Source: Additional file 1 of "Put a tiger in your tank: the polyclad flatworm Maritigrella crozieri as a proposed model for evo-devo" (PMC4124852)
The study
A review with new observations that presents the marine polyclad flatworm Maritigrella crozieri, a hermaphrodite collected in the Florida Keys, as a species for evolutionary and developmental work. It covers adult anatomy, feeding, reproduction, regeneration, embryos, larvae and a transcriptome.

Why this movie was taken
It belongs to the description of copulation in adults. It is a single close-up colour view of live, unlabelled, untreated animals; there are no fluorescent markers. The irregular black stripes on a paler background are the natural pigment pattern of the worm's dorsal surface. The paper describes an extendable male copulatory organ with a stylet (a sclerotised tip, reported as about 130 µm long); the paper's copulation figure, which refers to this movie, shows this organ in detail. The paper and the frames give no frame interval, playback speed, clock or scale bar.

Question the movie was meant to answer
How does the male copulatory organ of one adult interact with the body of its partner during sperm transfer?

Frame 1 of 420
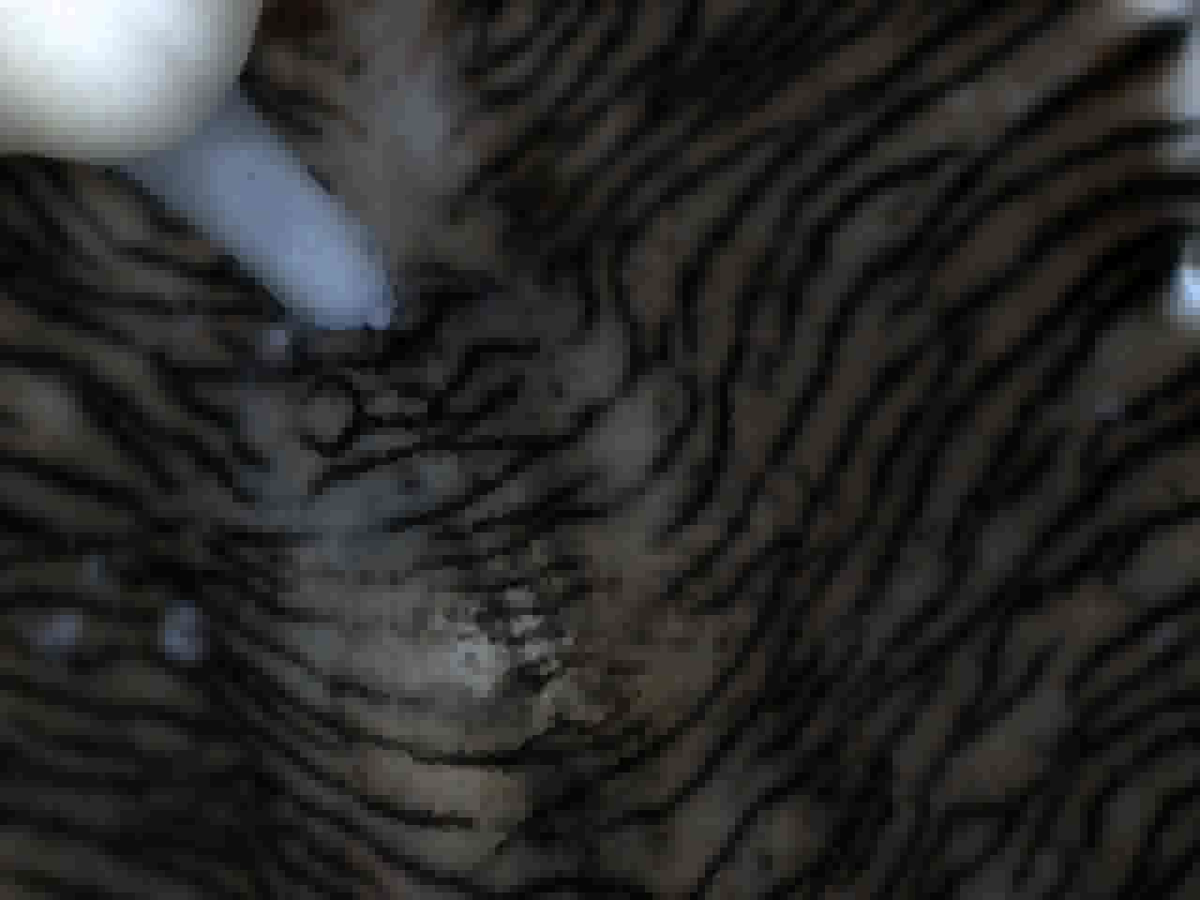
Two hermaphroditic flatworms, each carrying both male and female organs, are in close contact here, and the question is how one animal's male organ delivers sperm to its partner. The organ is an extendable papilla ending in a hardened stylet, probably everted by muscle and fluid pressure. In other flatworms with a needle-like stylet, sperm is injected through the partner's epidermis and then moves through the body toward the site of fertilisation, and some polyclads fence with their penises and parry each other's strikes (PMC8802240). The movie can test where the organ makes contact, whether it penetrates, and how the partner's body wall responds.

In this frame the male organ is probably already everted: a pale, blunt-ended shaft emerges from a swollen, opaque base, which could be part of the organ or the donor's own body, and reaches the partner's striped dorsal epidermis. Its lack of stripes fits an internal organ turned outward, and its firm shape suggests it is pressurised. The tip lies at or just above the skin; no stylet is visible, and one held beneath the blunt end would be hidden, so penetration cannot be judged. A small pale droplet already touches the tip, and a similar pale spot lies on the skin just beside it. Near the tip the pigment stripes bend and crowd, probably because the soft body wall is folded or contracted. Farther along, a paler, roughened patch interrupts them, which could be an earlier contact site, stretched skin or deposited material. Sperm transfer itself is not yet visible.

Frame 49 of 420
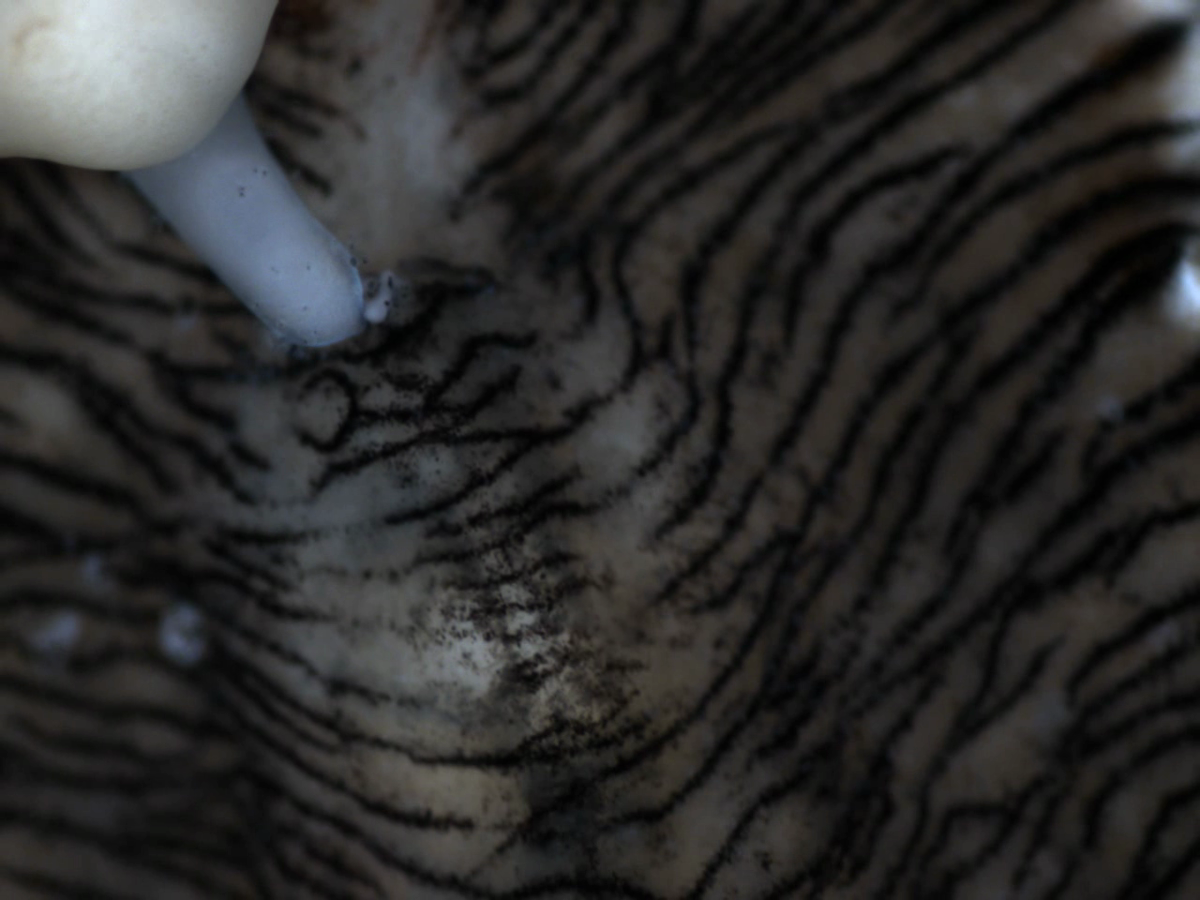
The probable male organ is probing or pressing along the partner's surface rather than visibly driving through it. After an almost still start, its blunt, rounded tip swings sideways and slightly forward by about a quarter of the shaft's width, gradually covering a small pale spot on the skin. The partner's looped stripes beside it move far less, so the movement belongs mainly to the organ. The swollen base becomes lobed as the shaft bends, and the tip shifts more than specks higher on the shaft, which fits muscles redistributing fluid in a pressurised tube, though slight extension and simple pivoting are hard to separate.

A small translucent clump, with a rounded droplet at its edge, stays on the partner's skin as the tip slides past it. It could be mucus, secretion or sperm-bearing material, but it was already there and no release is seen. Because the tip slides over the skin this freely, it is not firmly anchored during the sweep. The roughened patch farther along shows broken, granular pigment and no clear change, so its origin remains open. No stylet or puncture is visible.

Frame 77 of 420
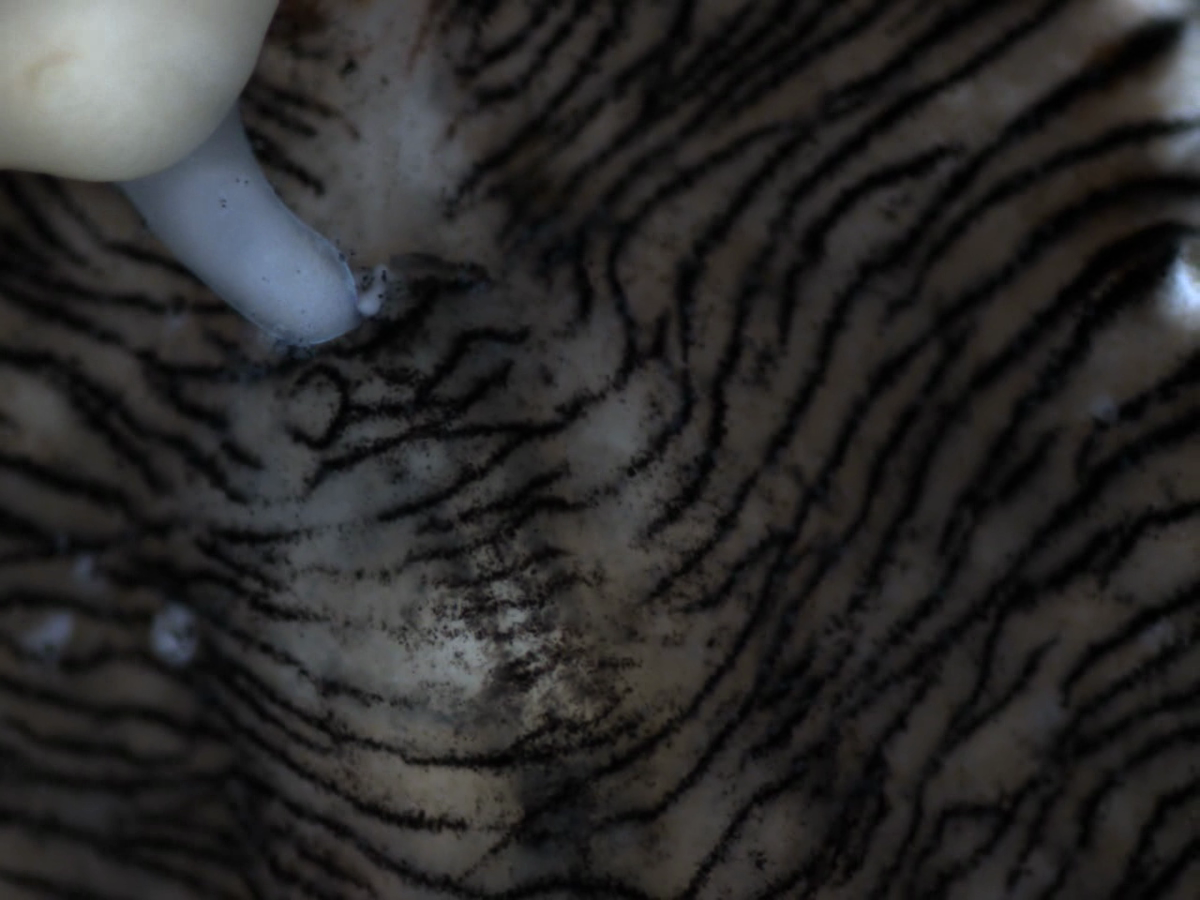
The male organ has almost stopped sweeping and now keeps its tip at one spot on the partner while its base pushes steadily toward it. The tip, the translucent clump and the looped stripes keep nearly the same spacing, but the swollen base advances over the upper shaft by more than a tenth of the shaft's width and the shaft bows. Specks on the upper shaft drift sideways and forward more than those near the tip, so the bend lies mainly along the shaft.

A soft, fluid-filled tube would bow this way if its base advanced while its tip met resistance. That resistance could come from simple pressing, mucus adhesion or an engaged stylet, and the view cannot separate these; active bending by muscle in the shaft wall could also contribute. The base has lost its lobes and rounded out, probably as its muscles shift the contents.

The partner's skin is not passive. Around and beyond the contact, the clump and looped stripes shift slightly toward the donor's base while skin far across the back does not. Either the tip is gripping this skin and drawing it along as the shaft bows, or the partner's own muscles are flexing that strip. The pigment pattern of the roughened patch is unchanged, and neither penetration nor sperm release is visible.

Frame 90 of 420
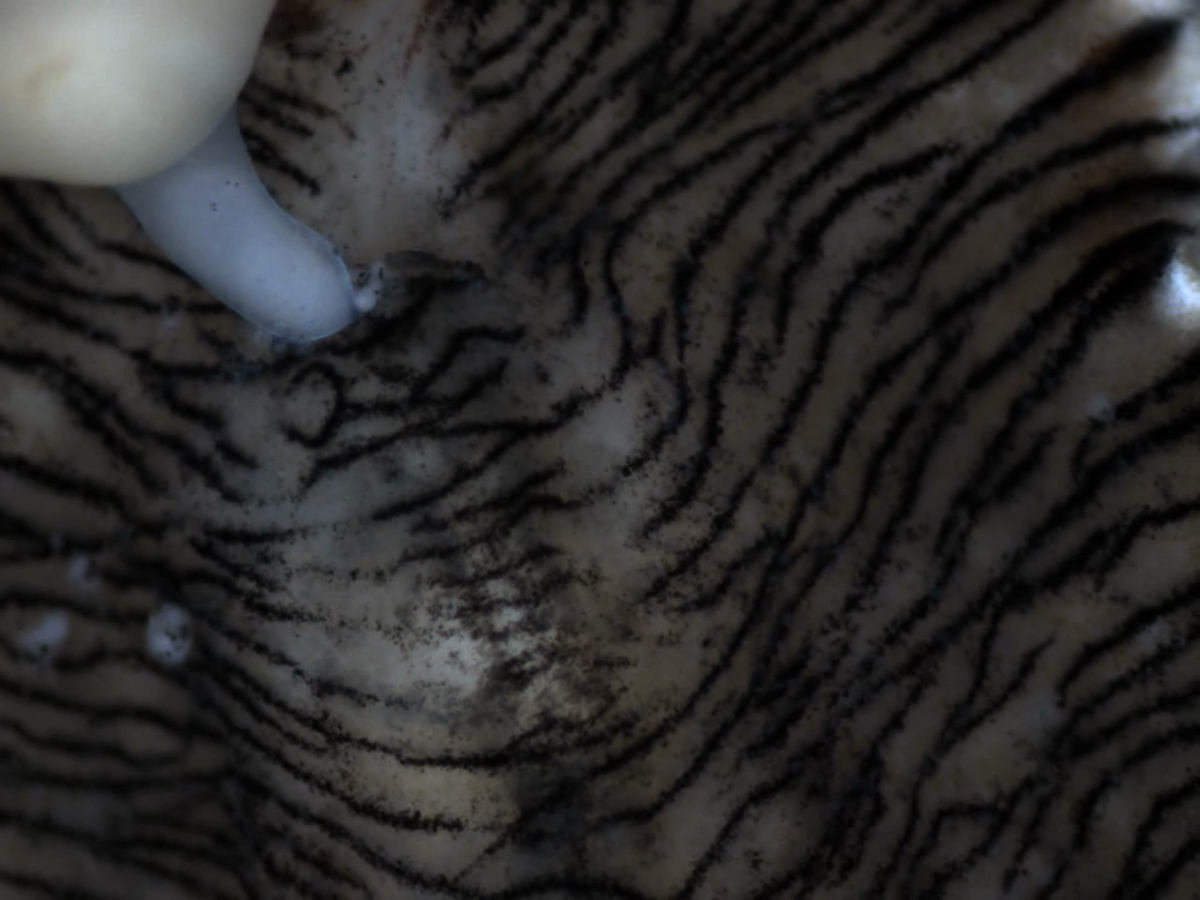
The donor is still pushing. The base goes on advancing over the upper shaft at about the same pace as before, and specks on the upper shaft keep moving sideways, so the bow deepens while the blunt end stays against the same small area of the partner. The pair or the view also drifts as a whole, but this bending remains when that shared shift is set aside. Continued advance against a stationary tip fits a pressurised tube being loaded along its length, with muscle tone in its wall resisting collapse.

The clump beside the tip and the looped stripes below it still creep toward the donor relative to more distant skin. The tip moving with the skin suggests that it is pressed on the partner or lightly stuck to it, though an engaged stylet would look the same, and the partner flexing its own body wall could add to the shift.

No travelling bulge or constriction that might mark material being pumped along the shaft can be seen. The clump and its droplet do not grow, and the skin shows no distinct pit around the tip, so sperm transfer remains unseen.

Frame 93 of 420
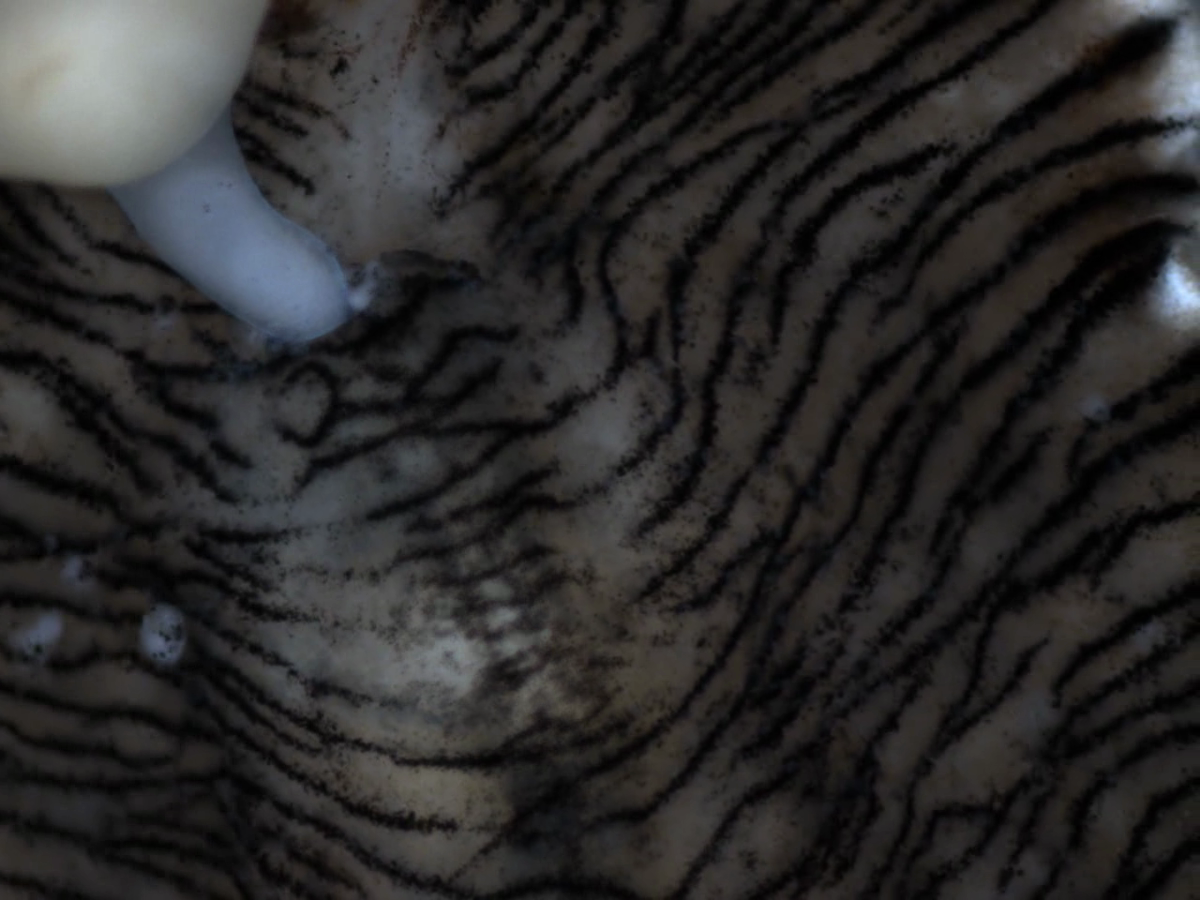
The male organ keeps its hold on the same spot. Its specks, blunt tip, the clump and the looped stripes all shift together by a tiny amount, as do pale spots far across the partner's back, so this is drift of the pair or the view rather than a stroke by the organ. The shaft keeps its bend and width and the base advances no farther, which suggests that muscle tone and fluid pressure are still being held.

The one possible local difference is in the roughened patch away from the tip, where small pale gaps between the pigment granules look slightly more distinct. Slight stretching or flexing of the partner's body wall could spread the pigment, but a small focus change could do the same, so I would not call it a response yet. There is still no visible puncture, release or pumping, and such a short steady interval cannot tell a resting contact from hidden sperm transfer.

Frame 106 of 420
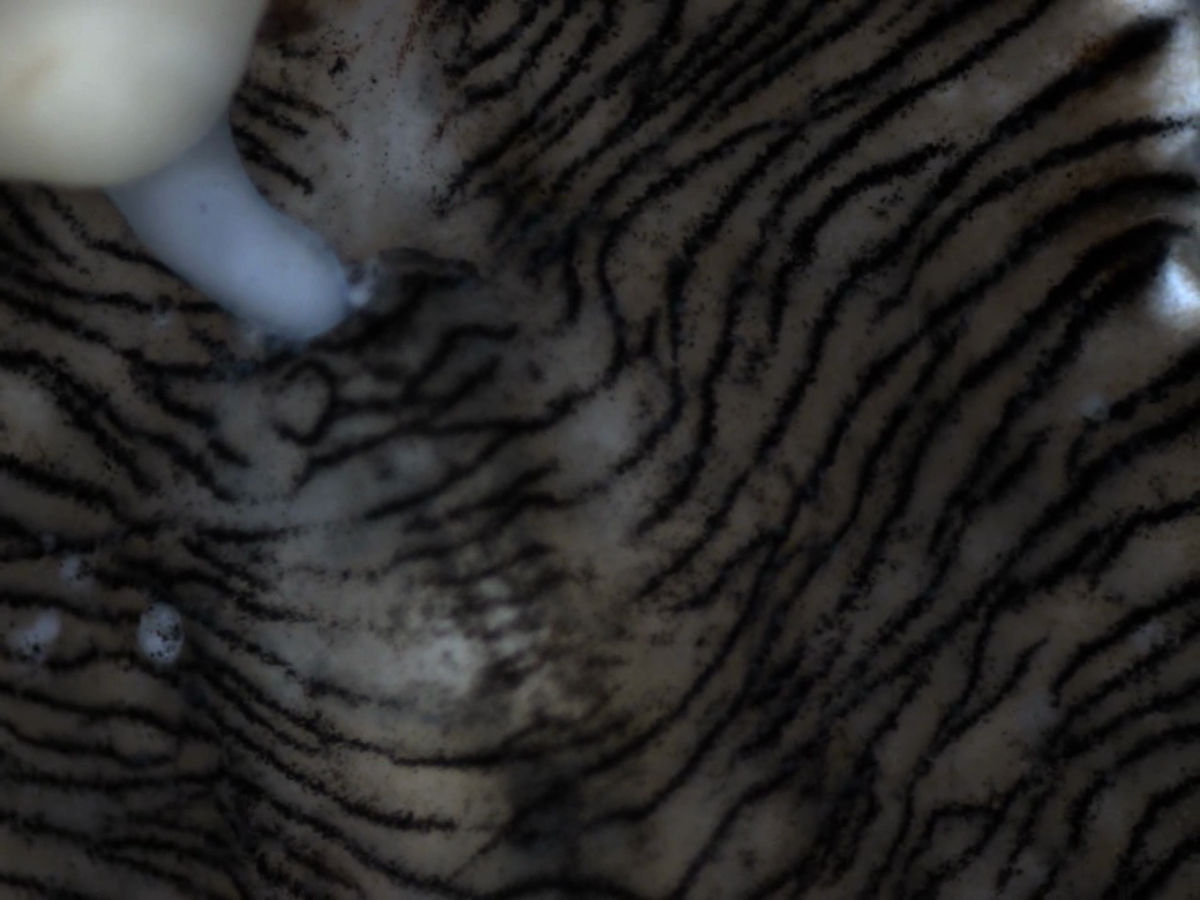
The male organ is still holding its contact, with no new stroke, bend or advance. The blunt tip stays against the translucent clump and above the looped stripes at the same spacing, and the base covers the same length of shaft. This longer steady stretch makes sustained muscle tone and internal pressure more likely than a momentary pause between probes, though a passively stuck tip would also stay put.

The specks and thin rim of the shaft blur while much of the partner's skin stays readable, which is a focus change rather than a change in the organ's wall. That also weakens the earlier hint of stretching in the roughened patch: its pigment gaps vary in clarity but keep their arrangement, so the partner's body wall shows no convincing response.

The clump does not grow and no bulge travels down the shaft, so sperm transfer, if under way, is hidden inside the organ or beneath its tip.

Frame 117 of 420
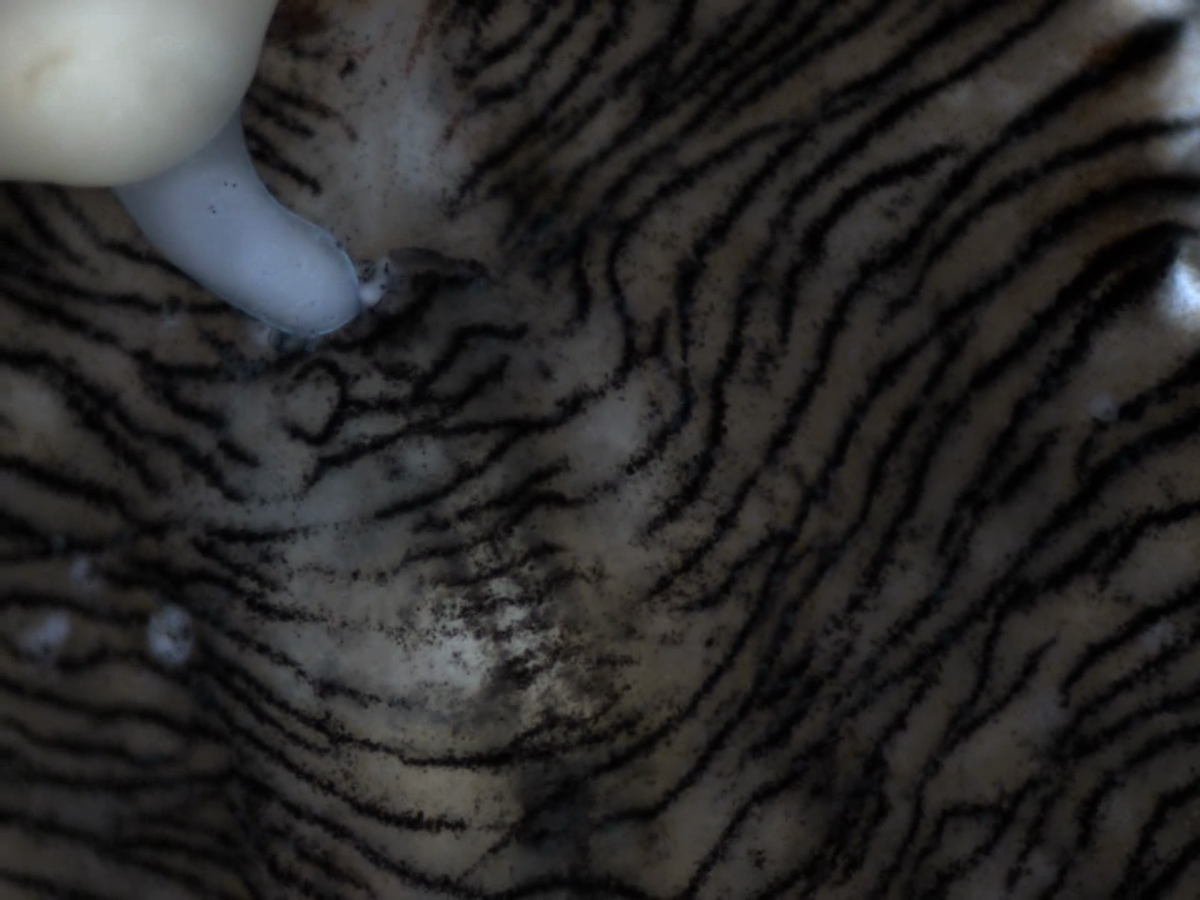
The male organ is still held against the same area of its partner, with no new stroke or advance. Its shaft, the clump, the looped stripes and the distant skin marks all shift together slightly, so the pair or the view is drifting while the organ keeps its bend.

As focus returns to the shaft, a thin, clear rim shows around an opaque core, probably the organ's lining or a mucus coat over muscle and contents. The rim runs smoothly around the blunt end, so that visible part lies over the skin rather than buried in it. A stylet could still be withdrawn, or engaged out of sight beneath the tip.

The clump now looks like small grains or droplets touching the tip, but it is not clearly larger. The roughened patch sharpens too, showing scattered pigment granules in their earlier arrangement; injury, stretching or deposited material remain possible. The partner shows no local contraction, and sperm transfer is still unseen.

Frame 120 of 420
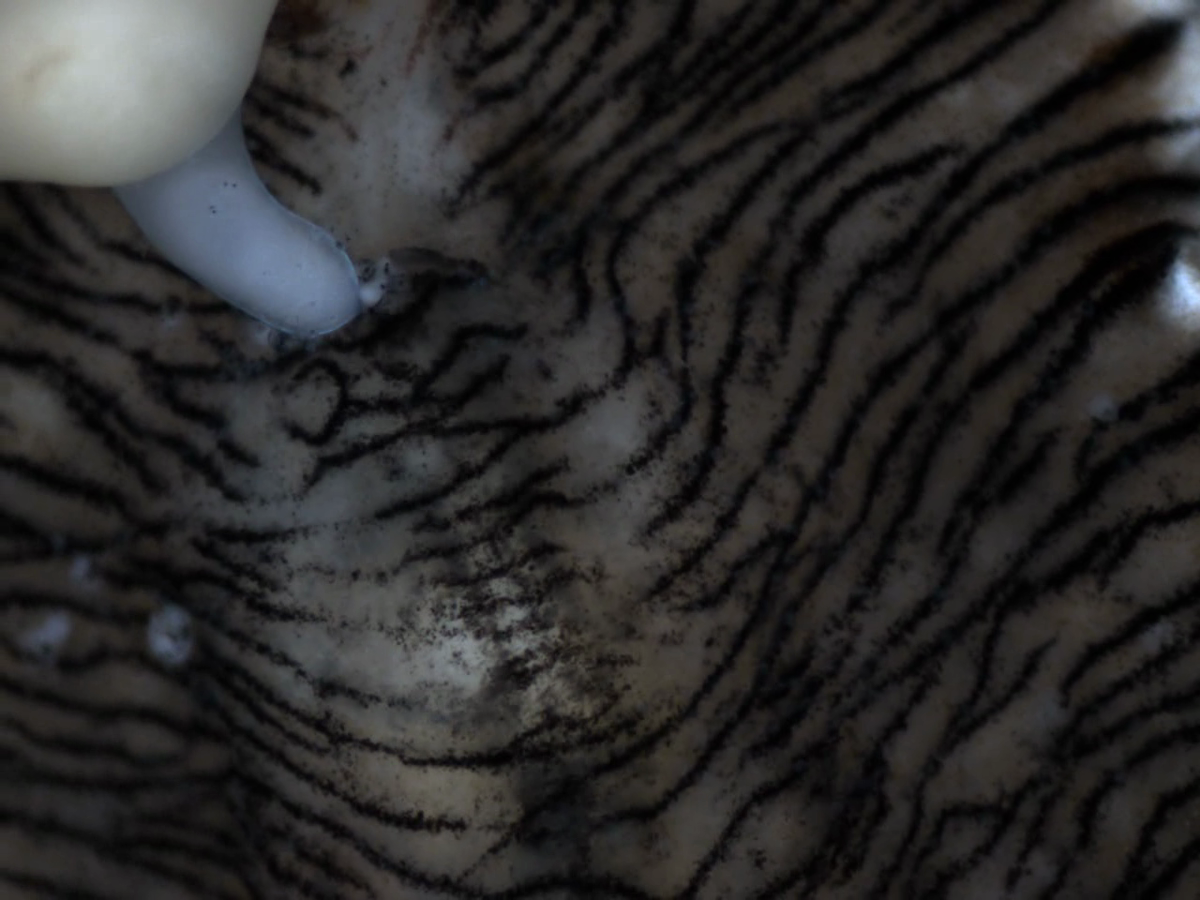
These frames give no new test of the male organ, because the picture is essentially repeated across them; the unchanged bend, tip and base therefore say nothing about whether the hold is active or passive. The last real view shows the organ bowed, with its blunt tip against the droplet and the partner's skin, and no stylet, pit or puncture in sight. Steady muscle tone and internal pressure would explain that posture, as would a tip passively stuck in mucus.

With the shaft in focus, the clear rim looks uneven along the side nearest the clump, where it stands slightly off the opaque core and carries a few dark grains. That fits a loose mucus coat holding particles a little better than a smooth organ lining, though a thin epithelium seen edge-on is still possible. The droplet has the same size as before, so there is no sign of sperm release, and hidden transfer cannot be excluded.

